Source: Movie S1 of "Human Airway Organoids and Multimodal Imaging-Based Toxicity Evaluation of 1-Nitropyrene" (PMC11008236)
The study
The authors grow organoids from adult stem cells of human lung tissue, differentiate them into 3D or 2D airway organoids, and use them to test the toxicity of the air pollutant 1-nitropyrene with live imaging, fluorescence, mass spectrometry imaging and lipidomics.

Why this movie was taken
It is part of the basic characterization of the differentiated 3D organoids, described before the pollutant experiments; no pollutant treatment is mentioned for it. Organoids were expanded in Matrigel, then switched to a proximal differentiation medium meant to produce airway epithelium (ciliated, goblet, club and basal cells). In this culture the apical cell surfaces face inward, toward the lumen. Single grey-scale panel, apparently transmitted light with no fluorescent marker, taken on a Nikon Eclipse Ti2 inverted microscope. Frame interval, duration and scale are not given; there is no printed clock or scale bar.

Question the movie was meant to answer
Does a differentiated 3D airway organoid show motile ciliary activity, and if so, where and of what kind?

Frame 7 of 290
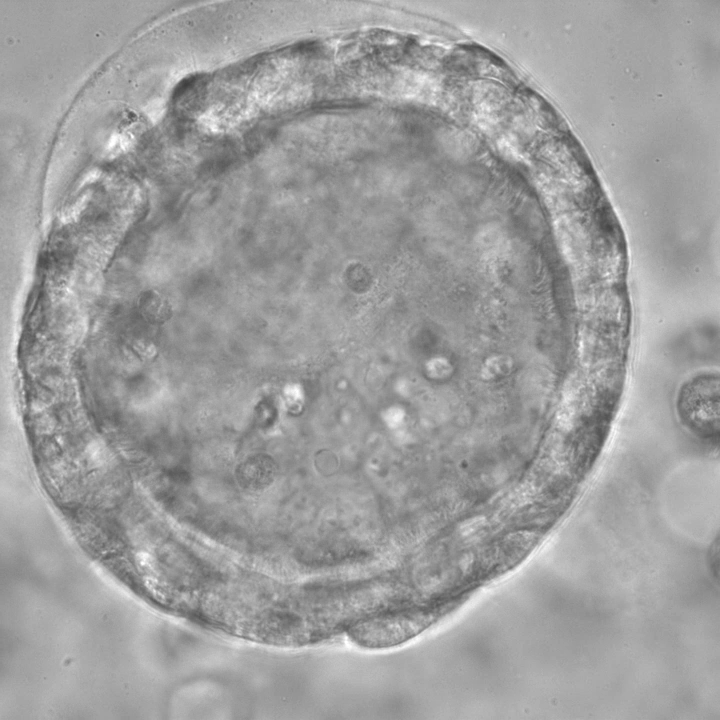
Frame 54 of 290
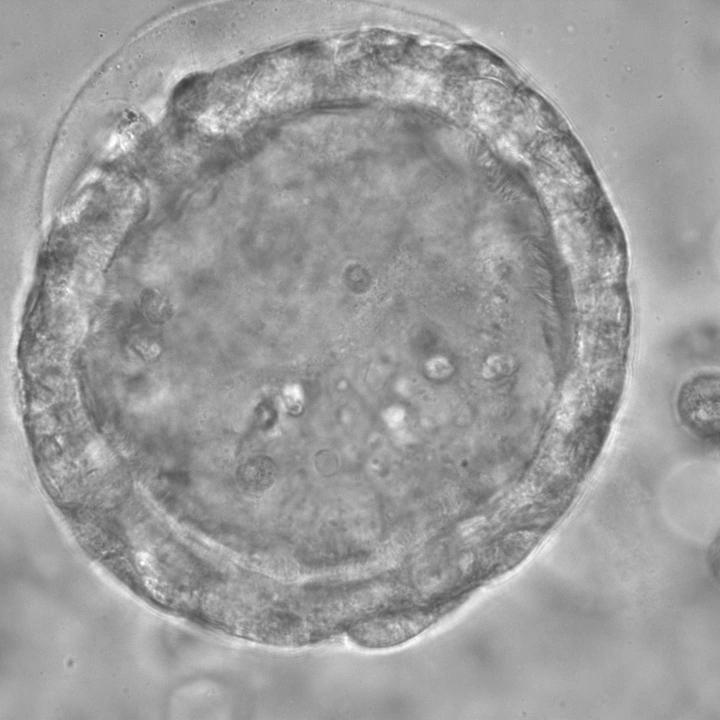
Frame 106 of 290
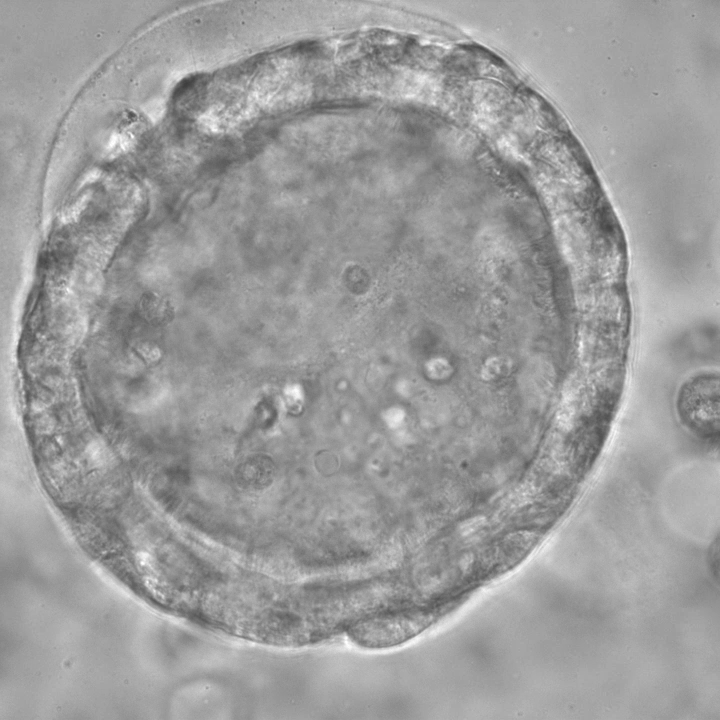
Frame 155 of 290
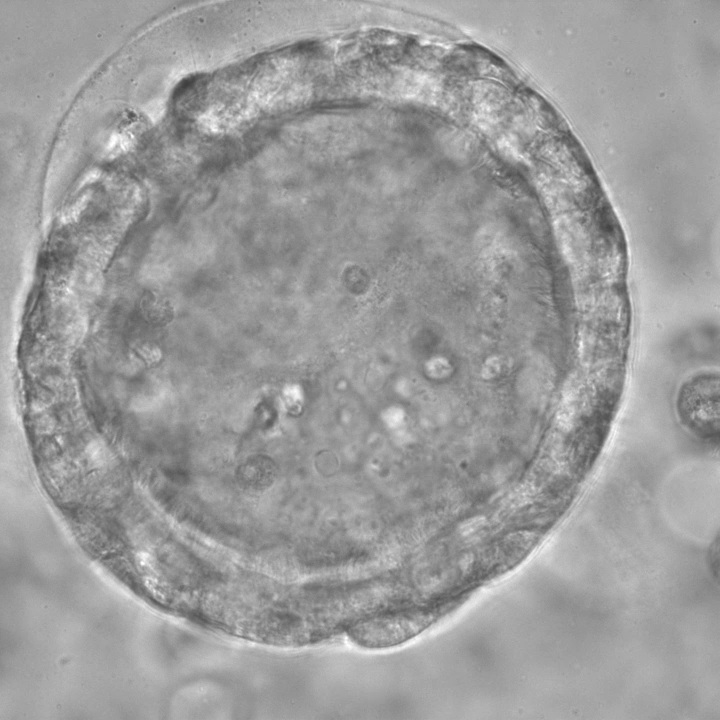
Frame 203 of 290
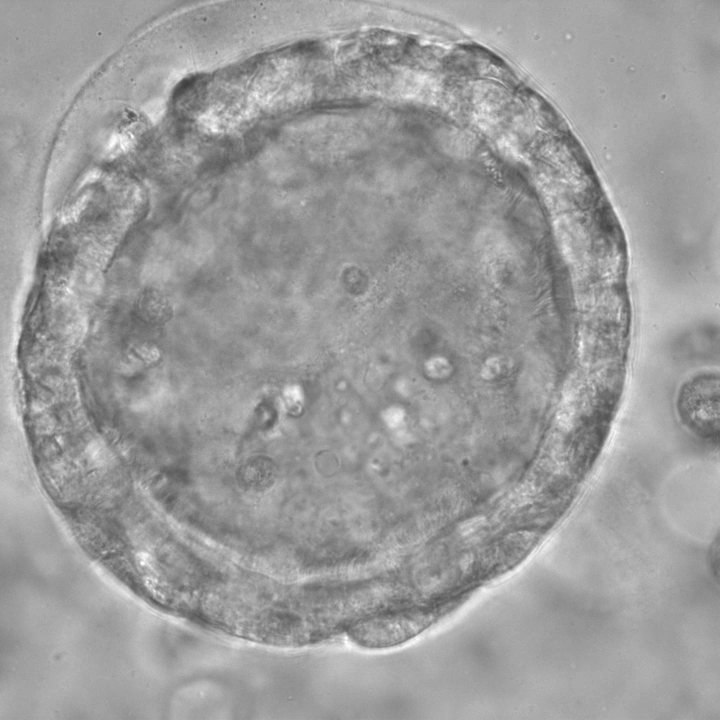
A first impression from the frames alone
A sustained one-way particle stream leaves the notch and runs along the outside of the organoid. Seen: fine particles in the crescent move together away from the notch, fastest near its mouth and by up to about one wall thickness over the movie, while particles elsewhere outside only jitter. The stream does not visibly stop, and the lumen keeps its size. Inference: an apical-in organoid should be a sealed sac, so a steady source at one wall defect suggests that luminal fluid is leaking or being pumped out. With a constant lumen size, any leak must be small or balanced by secretion. That would make the organoid a slow secretory pump with an outlet, which the background does not mention and which would matter for dosing and toxicity readouts. A medium current trapped by the envelope, or an out-of-plane neighbour, could also produce the stream.

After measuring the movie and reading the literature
A mini-airway may leak through its wall
In the showcase movie of one lab-grown human mini-airway, a steady one-way stream of particles leaves a notch in the wall, and one speck can be followed from the edge of the inner cavity, across the wall, to the mouth of that stream, which suggests that this supposedly closed sac has an open outlet.

What is missing comes first. There is no luminal dye, no z-stack, no second 3D movie and no test of cilia or secretion, so this is one organoid, one stream and one speck.

An airway organoid grown in Matrigel has its apical side inward and is normally treated as a sealed sac; the authors break theirs open before dosing for that reason. Movie S1 was taken to show cilia beating.

Fine particles in the clear crescent at the upper left leave a notch in the wall, turn along the outer surface and run right for up to about one wall thickness. In the right crescent 92% of 157 tracks go right; beyond the envelope 51% of 134 do, with low straightness. Speed is about 0.9 px per unique frame at the mouth and 0.16-0.35 along the wall, falling unevenly; the mouth is about 23% faster in the second half. The left crescent is nearly still. A passing current would not be expected to peak at the notch. Drift and repeated frames do not explain it.

The first reading missed one detail. A small speck leaves the luminal edge at frames ~124-138, crosses the otherwise motionless wall, fastest in its inner half, and reaches the notch mouth at frames ~191-194; a dark particle, perhaps the same one, then emerges and joins the stream. Neither 34 rotated wall paths nor 15 time shuffles scored as high, although the reversed path also scored well. It was the largest of 12 events in quiet wall. It fades twice, pauses and changes focus, so it could pass over the wall. Luminal texture beside the notch drifts toward it (18 tracks), but the left mid-lumen does not (113 tracks). I take the notch to be an open outlet, about 75% likely.

The larger claim, a slow secretory pump, is untested. The lumen radius is constant to under 0.1 px, but my estimated outflow predicts a change of only about that size or less, and by ciliary frequency the record probably lasts seconds. A recent tear, a secretion-fed outlet and ciliary exchange remain possible.

The paper's text, Figures 1 and 2 and the supplement do not mention the stream. Release through rupture sites is known in fused airway-organoid aggregates, and rupture with outflow is modelled in pancreas organoids. A related study called such organoids intact by dextran exclusion. What is left as new is a direct, seconds-scale view in a single ciliated organoid, unreplicated.

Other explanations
Within the outlet reading the drive cannot be told: 
(a) recent rupture or handling damage, emptying elastically, about 50%; a rounded-lip notch with protruding cells or debris is visible, but the movie cannot date it; 
(b) standing outlet fed by secretion, about 25%; flow over seconds fits but does not test it; 
(c) cilia-driven exchange through a hole, about 25%; beating lines much of the wall, but the mouth signal has little fast power (28% above 0.1 cycles/frame, against 67-85% at the inner notch and ciliated wall), and inflow elsewhere would be needed out of plane. 
Against the outlet reading: 
(d) medium or thermal current caught by the envelope, about 8%; does not fit the undirected outside particles, the still left crescent or the peak at the mouth. 
(e) Speck passing over the wall in another focal plane, with an out-of-plane neighbour or bleb as the source, about 16%; the focus change allows it; against it, the fastest stretch coincides with the inner wall and the path ends at the mouth. 
(f) Drift, compression or repeated-frame artefact, <1%.

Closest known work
Nearest: PMC8097322 (opened, passages read): aggregates of fused airway organoids release 'inner matter' from multiple epithelial rupture sites, intermittently over hours to days; lumens shrink and re-expand, ascribed to pressure rupture and fluid release. Same: airway epithelium, contents leaving through a wall opening. Differs: floating multi-organoid aggregates during fusion, clumps measured per hour. Left as new: a particle stream over seconds from one Matrigel-grown ciliated organoid, and one speck followed across the wall. 
PMC7903752 (opened): pancreas organoids oscillate in size; a model explains this by rupture, outflow and closure; outflow inferred. 
PMC10220522 (opened): the same differentiation approach; apical-in airway organoids called intact by dextran exclusion. The present movie suggests one exception. 
PMC12807866 (opened): diffuse leakiness lowers lumen pressure in pancreatic organoids; not one outlet. 
PMC8647008, PMC10127040 (opened): ciliated airway organoids; matched passages report no outlet. 
PMC12238380 (opened): no match to leak or rupture words.

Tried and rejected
Rejected: stage drift, brightness change, repeated frames; a general current outside; chance linking of noise (shuffles, rotated paths, quiet-wall events). A simple nearest-minimum follower lost the speck at frame 162; kymograph, path search on absolute contrast and a dense montage recovered it. The reversed path scored 93, above all shuffles and above all rotated paths (maximum 87), so the score is not used for direction. Dark content at the mouth varied (127, 113, 59, 45, 80 px by fifth) while the crescent stayed at 507-586: supply is not constant, not read as pulsing. Lumen size cannot test the leak at this length. All ten searches used; no seconds-scale stream from a single airway organoid was found in titles, abstracts or passages read, which is not proof of absence.

